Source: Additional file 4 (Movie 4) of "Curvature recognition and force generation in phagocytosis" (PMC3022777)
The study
The authors give living budded yeast (a Saccharomyces cerevisiae mutant, two rounded lobes joined by a concave neck) to Dictyostelium discoideum cells, and film how cytoskeletal and signalling proteins behave as the phagocytes deal with particles of this shape.

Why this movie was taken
To follow where and when actin structures are built up and taken apart during an encounter with a budded yeast. The Dictyostelium cell (AX2-214 background), under a thin agarose layer, expresses mRFP-LimEΔ (red, filamentous actin) and GFP-coronin (green, used as a marker for sites of actin disassembly, from earlier work). Confocal time-lapse. The same sequence plays twice: first with fluorescence over greyscale brightfield, which shows the yeast, then fluorescence alone on black; the change is a restart, not an event. The caption gives 2 s per frame (the methods give 3.94 s for the related figure panel, so this is slightly uncertain). Scale bar 10 µm. The paper does not identify the bright red area at the bottom edge of the first frame.

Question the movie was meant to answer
Where are coronin and filamentous actin relative to each other, the cell edge and the particle, and how does this change over time?

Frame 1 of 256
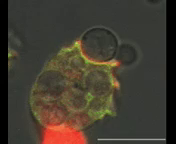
A Dictyostelium cell is partway through engulfing a budded yeast. To swallow a particle, the phagocyte polymerises branched actin beneath the membrane touching it, pushing a cup rim along the surface until the lips meet and close; older actin must be dismantled behind to recycle subunits and free the phagosome. LimEΔ reports filamentous actin, while coronin, from earlier work, marks where the network is being taken apart. The yeast poses a geometric problem: the rim must pass from a convex lobe into a concave neck, where it may continue, pause or try to close.

The cup already lines about a third of the larger lobe's outline in this optical section. Filamentous actin lies directly against the yeast, and coronin forms a layer on its cytoplasmic side, overlapping it in places. At the lip nearest the bud, actin extends slightly beyond coronin, as expected if assembly leads and disassembly follows, though one frame cannot show turnover. Coronin also concentrates in cortical projections away from the yeast, so it is not cup-specific. The large round compartments inside lack a strong actin coat; they are probably vacuoles or earlier phagosomes. The intense LimEΔ-channel signal behind the cell is unidentified, so I would not read it as cup actin.

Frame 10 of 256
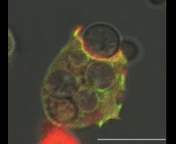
The cup is advancing along both flanks of the larger lobe, and its two lips behave differently. On the bud side, the lip at first pointed straight past the lobe, beneath the bud. Its actin then turned inward and now follows the lobe into the neck, while coronin lies at the outer corner beside the bud. Probably new polymerisation along the particle redirected the rim as the misdirected part was dismantled. The opposite lip has grown a pointed projection, actin-rich at its tip with coronin behind, and it stands slightly off the yeast, so protrusion there does not depend on tight contact along its whole length.

The free cortex below the bud gives the first hint of sequence: an actin-rich protrusion there became mainly coronin-labelled, consistent with assembly followed by disassembly. The cup differs because actin persists against the yeast with coronin still behind it, suggesting that particle contact sustains polymerisation. Coronin between the internal compartments also persists, so it is not confined to the cell edge.

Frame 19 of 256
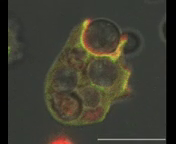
The bud-side lip reaches the neck, hesitates, then restarts toward the bud. It first climbs the larger lobe behind an actin-rich tip. The tip then stalls at the neck while coronin spreads almost to its end, suggesting that local disassembly has caught up with assembly. A fresh actin cap then appears ahead of the coronin and bends toward the bud. Probably polymerisation was re-initiated there instead of the cup closing through the neck, although the cap overlaps the bud's brightfield image and could lie above or below it. The abandoned corner beside the bud loses its coronin, supporting the idea that the misdirected part was dismantled.

The opposite lip closes its gap with the yeast and advances along it; coronin briefly broadens behind the actin, then narrows to a thin layer. On the free flank, new actin-edged protrusions form, while the coronin-rich points farther back flatten and lose signal, consistent with dismantling. Coronin between the compartments fades as well, so that patch is also temporary.

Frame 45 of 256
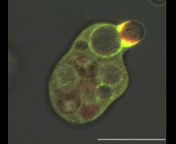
The phagocyte has finished enclosing the larger lobe in this section and, after a pause at the neck, is now swallowing the bud. Before the rim moved on, the actin cap on the bud-side lip became coronin-rich and stalled. The opposite lip swept over the lobe and met the neck while the bud-side lip waited; only then did fresh actin edge both sides and push onto the bud, which it now lines about halfway. Thick wedges where actin and coronin overlap flank the neck, with actin-richer tips ahead. A single dense mass covered the neck until the optical section shifted around frames 39-42, so the wedges are probably cuts through a collar around it. The collar might squeeze the neck, but no constriction is visible.

Around the enclosed lobe, the actin lining gave way to a mixed layer and then a mainly coronin ring, consistent with dismantling. Actin therefore goes although the membrane still surrounds the yeast, so contact alone does not sustain it. The free-flank protrusion follows the same sequence and is resorbed as assembly concentrates at the bud. A coronin-rimmed internal compartment also appears, though the same section shift may contribute.

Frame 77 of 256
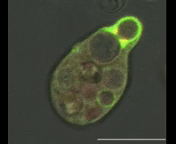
The phagocyte closes over the bud and within seconds switches that coat from assembly to disassembly. Actin-rich lips converge over its far pole, joining in this section by about frame 66; complete membrane sealing cannot be confirmed. Coronin then rises around the bud as actin falls, and it becomes the dominant signal by about frame 76, as on the larger lobe. The two proteins share one layer here: the faint actin fringe outside coronin at the far pole matches a fixed displacement between the channels, so it says nothing about which side is dismantled first. The larger lobe has meanwhile lost its coronin ring on the deep side, while coronin persists where the lobe abuts the outer cortex near the neck, so dismantling has spread unevenly.

The neck wedges persist after the rim has passed, so the concave neck retains a dense collar, actin-richer toward the bud. Its coronin share rises, consistent with delayed dismantling, without visible constriction.

A small compartment near the cortex opposite the free flank gains coronin spots and disappears, possibly by exocytosis or leaving focus. The coronin-rimmed compartment persists, its coat fluctuating.

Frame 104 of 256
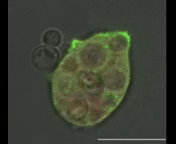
The phagocyte dismantles the last of its uptake machinery and rounds up around the yeast. The collar at the concave neck follows the earlier sequence, only later: its actin-rich core fades until coronin dominates by about frame 95, then thins to strands and finally a spot. This supports delayed loss of actin there rather than a permanent structure. The bud's coronin coat thins too, persisting mainly where the bud abuts the outer cortex. As the coat weakens, the protruding bud sinks into a smoother cell outline, probably drawn in by cortical tension. The lobes now look smaller and separated, most likely from tilt or focus change, so this does not show that the neck was cut.

On the cortex opposite the free flank, close to where the coronin-spotted compartment disappeared, a weakly labelled bulge appears by frame 81 and gains coronin later, possibly a bleb rebuilding its cortex. A second budded yeast then arrives alongside, but no actin cup forms. The coronin-rimmed compartment becomes patchy.

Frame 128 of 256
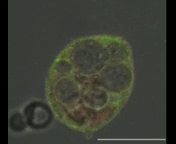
The phagocyte completes the switch from uptake to quiet storage: no strong actin coat re-forms around either lobe, and coronin thins to a faint cortical layer. The coronin spot at the neck drops out with both lobes at frame 110, when the second yeast's focus also jumps, returns at 111 and is absent from 112 onward, even after both lobes are distinct again. This favours loss of the last collar remnant, although the section is still moving. The cap where the bud abuts the outer cortex thins until only a trace remains. On the opposite flank, the rebuilt bulge breaks into coronin spots, then flattens, so cortex and phagosome lose their coats by similar steps. Cytoplasmic coronin and LimEΔ signals fall together from about frame 113, so section or bleaching dims both and released coronin cannot be followed into the cytoplasm.

The enclosed lobes look larger and adjacent again as several compartments enlarge together, supporting tilt or focus as the reason they had seemed separated. The coronin-rimmed compartment shrinks to a spot and vanishes, consistent with emptying or leaving focus. A small, weakly labelled protrusion forms at the opposite end of the cell and remains.

The second yeast slides along the cell and touches it without triggering an actin cup, so proximity alone is insufficient; perhaps adhesion is too weak or brief.

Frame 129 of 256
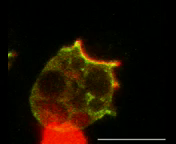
The phagocyte has not started a second uptake: the recording restarts here, without brightfield, so this is again the partly built cup on the larger lobe, and the yeast is now only inferred from the concave cell edge. In this cup, filamentous actin forms a continuous band on the particle side, with a thinner coronin layer beneath it. A fixed displacement between the channels exaggerates the gap, but a shift of roughly 0.1 µm remains, and other work on yeast uptake places coronin at the same boundary between cup actin and cytoplasm (PMC2851664). The two overlap most in the lips, and actin caps both tips, consistent with assembly at the rim and disassembly behind it. A fragment of a neighbouring cell at the field edge is also actin-rich, but too small for its layer order to be trusted.

Coronin without much actin marks the rear free-flank projection and patches around a small compartment. Diffuse LimEΔ-channel signal fills areas near the cell's rear rather than lining membranes. Similar areas remained at frame 128 without the bright neighbour, so glare alone cannot explain them; they may be mRFP or autofluorescent material in degradative compartments.

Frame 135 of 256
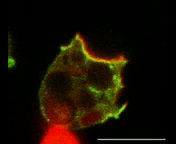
The bud-side lip redirects itself by splitting, a step brightfield had obscured. Its actin-rich tip first extends straight, then forks around frames 132-133: the particle-side branch stays actin-rich and turns along the inferred lobe, while the outer branch becomes coronin-labelled. This supports renewed assembly along the particle with dismantling of the misdirected part. The cup floor behind hardly changes in its balance of actin and coronin, so turnover is being adjusted at the lip rather than along the whole cup.

The cortex below the bud runs the sequence faster: an actin-rich knob acquires coronin within one or two frames, then flattens as coronin spreads inward behind a weak actin edge. The neighbouring cell's protrusion also becomes mainly coronin-labelled, so this succession needs no particle. Yet the coronin-rich rear projection sends out a new actin-tipped spike by frames 134-135, showing that a disassembling region can restart growth.

The small coronin-patched compartment shrinks from view, by emptying or leaving focus.

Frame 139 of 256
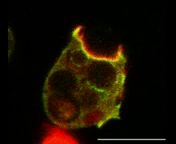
The phagocyte extends both cup lips while taking down protrusions that have no particle to follow. On the bud side, the particle-side branch lengthens along the inferred lobe as a thin, actin-tipped lip. The outer branch shortens into a blunt corner and loses coronin by frame 139, completing the redirection. The opposite lip elongates and curls inward with actin at its tip and inner face and coronin on its outer side, probably because polymerisation is biased toward the particle. A small gap beneath its tip fits protrusion ahead of close contact. The cup floor keeps both its actin and coronin nearly unchanged, a steady layer rather than one being dismantled.

Away from the cup, the rear spike loses its actin tip by frame 136, becomes mainly coronin-labelled and shrinks to a stub; its restart was brief. The coronin-rich knob behind the opposite lip also flattens. A second rear point appears already coronin-labelled, so any actin-first phase was missed or lay outside the section.

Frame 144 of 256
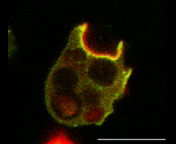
The two cup lips, though part of one cell, fall out of step. The bud-side lip lengthens behind an actin cap until about frame 141. Coronin then fills it from the base, replaces the actin-rich tip by frames 143-144, and elongation nearly stops. The brightfield run placed this stall at the neck, so assembly probably falters as the surface turns concave and disassembly catches up; a tip leaving the section could contribute. The opposite lip keeps actin at its tip and closes the gap beneath it. Coronin broadens into a wedge behind the tip, so coronin nearby does not stop a lip while its leading edge still polymerises. The cup floor keeps its particle-side actin, so turnover is controlled locally.

On the free flank, an actin-rich knob emerges at frame 141, sharpens with coronin at its base, and is mainly coronin-labelled by frame 144. It resembles the stalled lip, but without a particle. The older rear points blunt, and coronin between compartments fades.

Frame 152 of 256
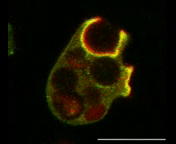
The bud-side lip shows that coronin replacing actin at a tip is reversible. Actin reappears at its coronin-filled tip by frame 145, and by frame 147 the lip has lengthened and bent outward, toward where brightfield placed the bud. Coronin then enters this cap, and the tip becomes a blunt club with actin only along its end and inner edge; advance stops again by about frame 149. Probably polymerisation keeps being re-initiated at the neck but is not sustained. Along this lip's inner wall, the actin-rich lining gives way to a mixed layer.

The opposite lip climbs behind its actin tip, then curls over the lobe's far side in frames 149-152, narrowing the opening. Coronin fills the stretch behind, while particle-side actin persists over much of the cup.

On the free flank, a faint actin bulge acquires coronin by frames 148-149, while actin returns to the older coronin-rich corner; the rear points flatten. The diffuse internal LimEΔ-channel signal persists as the bright neighbouring signal recedes, again arguing against glare.

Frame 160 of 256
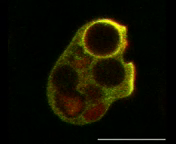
The opposite lip completes its sweep and meets the waiting bud-side lip, enclosing the larger lobe in this section. It sends a thin, almost coronin-free actin strand ahead by about frame 155, which reaches the other lip around frames 156-157; coronin then fills the joined stretch by frame 159. Only after contact does fresh actin edge the outer face of the bud-side lip, facing the inferred bud, supporting the order seen with brightfield. Probably the rim's arrival at the neck permits renewed assembly toward the bud, though timing alone cannot prove it. The closed ring need not mean a sealed phagosome, since the optical section may pass above or below the neck.

Along the old cup floor, actin fades by about 40% and coronin more slowly, starting before the lips meet, and the small separation between the two layers narrows sharply. Dismantling therefore spreads along the older cup while the lips finish. On the free flank, the two-cornered protrusion fills into one straight front where actin and coronin overlap, showing that assembly continued there too, with turnover already following.

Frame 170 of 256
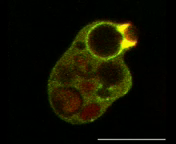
The phagocyte now concentrates assembly on the bud while dismantling actin elsewhere. At the neck, actin and coronin build into a dense, overlapping mass by frames 167-168, with actin-richer signal along its bud-facing edge. By frame 170 this mass appears as two wedges flanking the neck, their actin-rich tips reaching along the bud. Internal compartments change abruptly at the same time, so a focus or tilt change probably exposed the open middle of a collar previously cut off-centre, rather than the collar splitting. This supports the caution that the closed ring was not a sealed phagosome. Diffuse LimEΔ signal over the bud probably comes from cup actin above or below the section.

Around the larger lobe, the mixed coat thins to a mainly coronin ring. The free-flank front loses its actin edge, becomes coronin-rich by frame 167, then weakens and rounds off. Competition for actin or its activators could link this retreat to growth at the bud, though timing alone cannot show it.

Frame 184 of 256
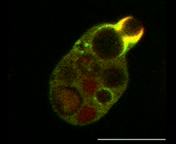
The phagocyte pushes its cup over the bud while clearing the oldest part of the coat behind. Both lips lengthen, and the one nearer the free flank begins curling around the bud's far side by frame 184. Actin leads at the tips and along the bud, while coronin overlaps it in the wedges and dominates at their cytoplasmic base, consistent with assembly along the particle and turnover behind. Around frames 175-177 actin bridges the wedges across the bud's base, then this bridge fades as the section shifts, supporting a collar around the neck.

The larger lobe's coronin ring fades mainly on the deep side, where the cup began, and persists toward the neck and outer cortex. Coat age may therefore set the order of dismantling.

A small compartment by the opposite cortex gains coronin on one side by frame 179, then breaks into spots and shrinks. Other Dictyostelium work describes coronin on late, actin-coated endosomes and actin returning to postlysosomes just before exocytosis (PMC7262877), but release is not visible here. Another compartment keeps a fluctuating coronin rim, so coronin recruitment does not always lead to prompt shrinkage.

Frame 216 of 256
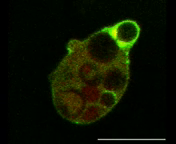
The phagocyte joins its cup around the bud, then turns the new coat over from actin-rich to coronin-rich. Thin actin tips nearly meet at the far pole by frame 189 and form a continuous ring by 195, when coronin is already in the same layer. The ring is mixed at 200, mainly coronin by 205, and thinner by 216, as actin at the far pole falls by about 60% from its peak while coronin falls by about a fifth. Dismantling therefore probably spreads soon after closure; sealing remains unproven.

On the free-flank side, weakly labelled cytoplasm separates wedge and coat from the outer cortex in frames 189-195, suggesting that this collar belongs to the phagosome side. It loses actin last: a small actin-rich core persists in the opposite wedge, while the larger lobe's coat is nearly gone.

The coronin-spotted compartment disappears; a coronin patch then marks the nearby cortex before a weakly labelled bulge emerges there by 209. Membrane added by exocytosis could contribute, but this is a guess.

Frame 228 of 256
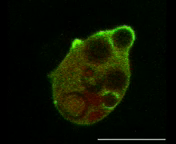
The phagocyte now dismantles the collar at the concave neck, the last dense part of its uptake machinery. The collar's actin core shrinks most steeply around frames 216-219 and can no longer be distinguished by about 222, leaving coronin. The free-flank wedge then recedes, while the opposite wedge thins to a strand between lobe and bud by 228. Actin therefore goes before coronin here too, only later than around either lobe. In a companion recording of another cell, bleached actin at the neck regains half its brightness in about 7 s, so such a collar is probably kept by continued polymerisation, and it ends when that polymerisation stops.

The bud's coat opens from frame 224 where it faces deep cytoplasm, but remains bright along the outer cortex, where phagosome coat and cell cortex may be superimposed. Diffuse coronin beside the vanished wedge barely changes, so any coronin released from it is too dilute to see here.

The weakly labelled bulge gains coronin from its base, then overlapping actin, and contracts into a compact cap. This supports a bleb rebuilding its cortex, unlike the actin-first protrusions. The coronin-rimmed compartment persists, its coat still fluctuating.

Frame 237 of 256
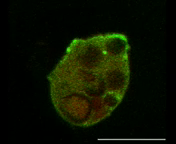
The phagocyte strips the last assembly machinery from the yeast and draws the enclosed bud inward. The collar strand at the neck gives way to a coronin spot by frame 229. The spot dims around 231, then stays compact and bright through 237, with no comparable actin core. It is probably the last collar remnant, though the strand's abrupt loss as both lobes appear smaller suggests that tilt or focus change contributes.

The bud's coronin coat is now mostly confined to the outer cortex. As the coat weakens, the bud stops protruding and the outline smooths, fastest before about frame 233. This fits cortical tension drawing it in once local support is lost, although no force is measured here.

The rebuilt bleb cortex loses its compact cap, spreading into coronin patches along a flatter edge. The coronin-rimmed compartment breaks into patches by 231, then regains a partial rim, so patchiness in its coat can be transient and need not mean that it is emptying.

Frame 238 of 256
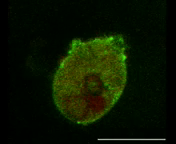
The phagocyte probably did not change much here; the optical section moved to another level of the cell. Both yeast-sized dark lobes, the coronin spot at the neck and the coronin-rimmed compartment all vanish within one frame. Evenly labelled cytoplasm takes the lobes' place, and a different, ring-like dark compartment appears near the cell's middle. No single disassembly step would remove unrelated structures together, and in the brightfield run the second yeast changes focus at this same moment.

The new level still informs: no actin-rich cup or collar is hidden there, and cytoplasmic coronin is diffuse. The coronin layer over the bud appears as a patchy mesh at the cell corner, probably because the section grazes the cortex or the remaining phagosome coat. Coronin also lies in patches along the adjoining edges, so the cortex keeps local turnover sites. The diffuse LimEΔ-channel compartment persists, suggesting that it extends through both levels.

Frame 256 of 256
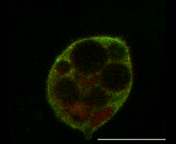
The phagocyte ends in quiet storage, with no new cup and a smoother cortex. The section excursion is brief: both lobes and the coronin spot between them return at frame 239, so the spot had survived it. The spot is then missing from 240 onward, including from 244, when the lobes are sharp and side by side. This favours loss of the last collar remnant, although the section is still moving and may miss it. The yeast-sized lobes and several other compartments enlarge together, more likely from the changing section than from all of them swelling. Cytoplasmic coronin and LimEΔ signals fall together meanwhile, so the loss of coronin is not specific. Coronin's mesh and cortical patches give way to a thin, fairly even layer, consistent with fewer local turnover sites.

One coronin-rimmed compartment near the cortex shrinks and loses its coat between frames 244 and 256 while its neighbours enlarge. Emptying is therefore plausible, but release is not visible. Another, on the opposite side, shows a coronin rim by frame 250 that weakens without comparable shrinkage. A narrow, weakly labelled protrusion appears at the cell's far end around frame 247 and is still present at the end.

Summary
The phagocyte swallows a budded yeast by polymerising actin along its surface and dismantling older coat behind. Times count from the start of either run at 2 s per frame and would roughly double at 3.94 s. The cup already lines part of the larger lobe at 0 s. One lip first extends straight past it, then forks at about 6–8 s and redirects along the yeast. That lip stalls at the neck near 30 s and briefly restarts, but stays there until the opposite lip arrives at about 54–56 s. Assembly then moves onto the bud while the larger lobe's coat becomes mainly coronin. Actin surrounds the bud in this section by about 130 s, and coronin dominates there by about 150 s. The collar at the neck loses its actin last, by about 186 s. Its remaining coronin spot is last seen at about 220 s and is still absent near 230 s, when both lobes are sharp again. The cell ends rounded, with thin cortical coronin and no second cup, although membrane sealing was never shown.

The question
The movie answers this partly: clearly for order and position, only indirectly for disassembly. While the cup advances, filamentous actin lies against the yeast and caps the lips, and coronin lies on the cytoplasmic side and behind the tips (frames 1, 129–153). The layers are only about 0.1 µm apart once a fixed displacement between the channels is allowed for, and they merge as the lobe is enclosed (156–166); other work found the same arrangement in yeast-induced cups (PMC2851664). Over time coronin overtakes actin, then fades, on the larger lobe (160–184, though it persists along the outer cortex), the bud (195–228) and finally the neck collar (216–244). Free cortical protrusions mostly follow the same order (129–144), so a particle is unnecessary. Coronin at a tip does not commit it to collapse (145–147). Actin loss supports disassembly, but flux was not measured, and focus shifts, notably at 238, limit the late timing.

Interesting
1. The bud-side lip waits at the neck and advances onto the bud only after the opposite lip arrives (16–32, 144–160). Rim closure there may permit renewed assembly. I am moderately sure of the order, not of the cause. Fast volumetric imaging of many uptakes, with yeast shapes varied, would test it.

2. The neck keeps an actin-rich collar longest (167–222). In a companion recording of another cell, bleached neck actin regains half its brightness in about 7 s, which favours continued assembly over a merely thick, slow network; concave curvature may sustain it. I am fairly sure of the delay, moderately sure of continued assembly, unsure that curvature is the cause. Repeating the bleaching at neck and lobes of one cell, alongside Arp2/3 and with particles of different neck depth, would test it.

3. Coronin coats some internal compartments: some shrink or disappear, while another's coat fluctuates without prompt shrinkage (179–256). They may be late endosomes preparing for exocytosis, a stage at which actin coats are known (PMC7262877), with coats that can abort or rebuild. My confidence is low because focus changes. Volumetric imaging with vacuolin and a fluid-phase dye would test identity and release.

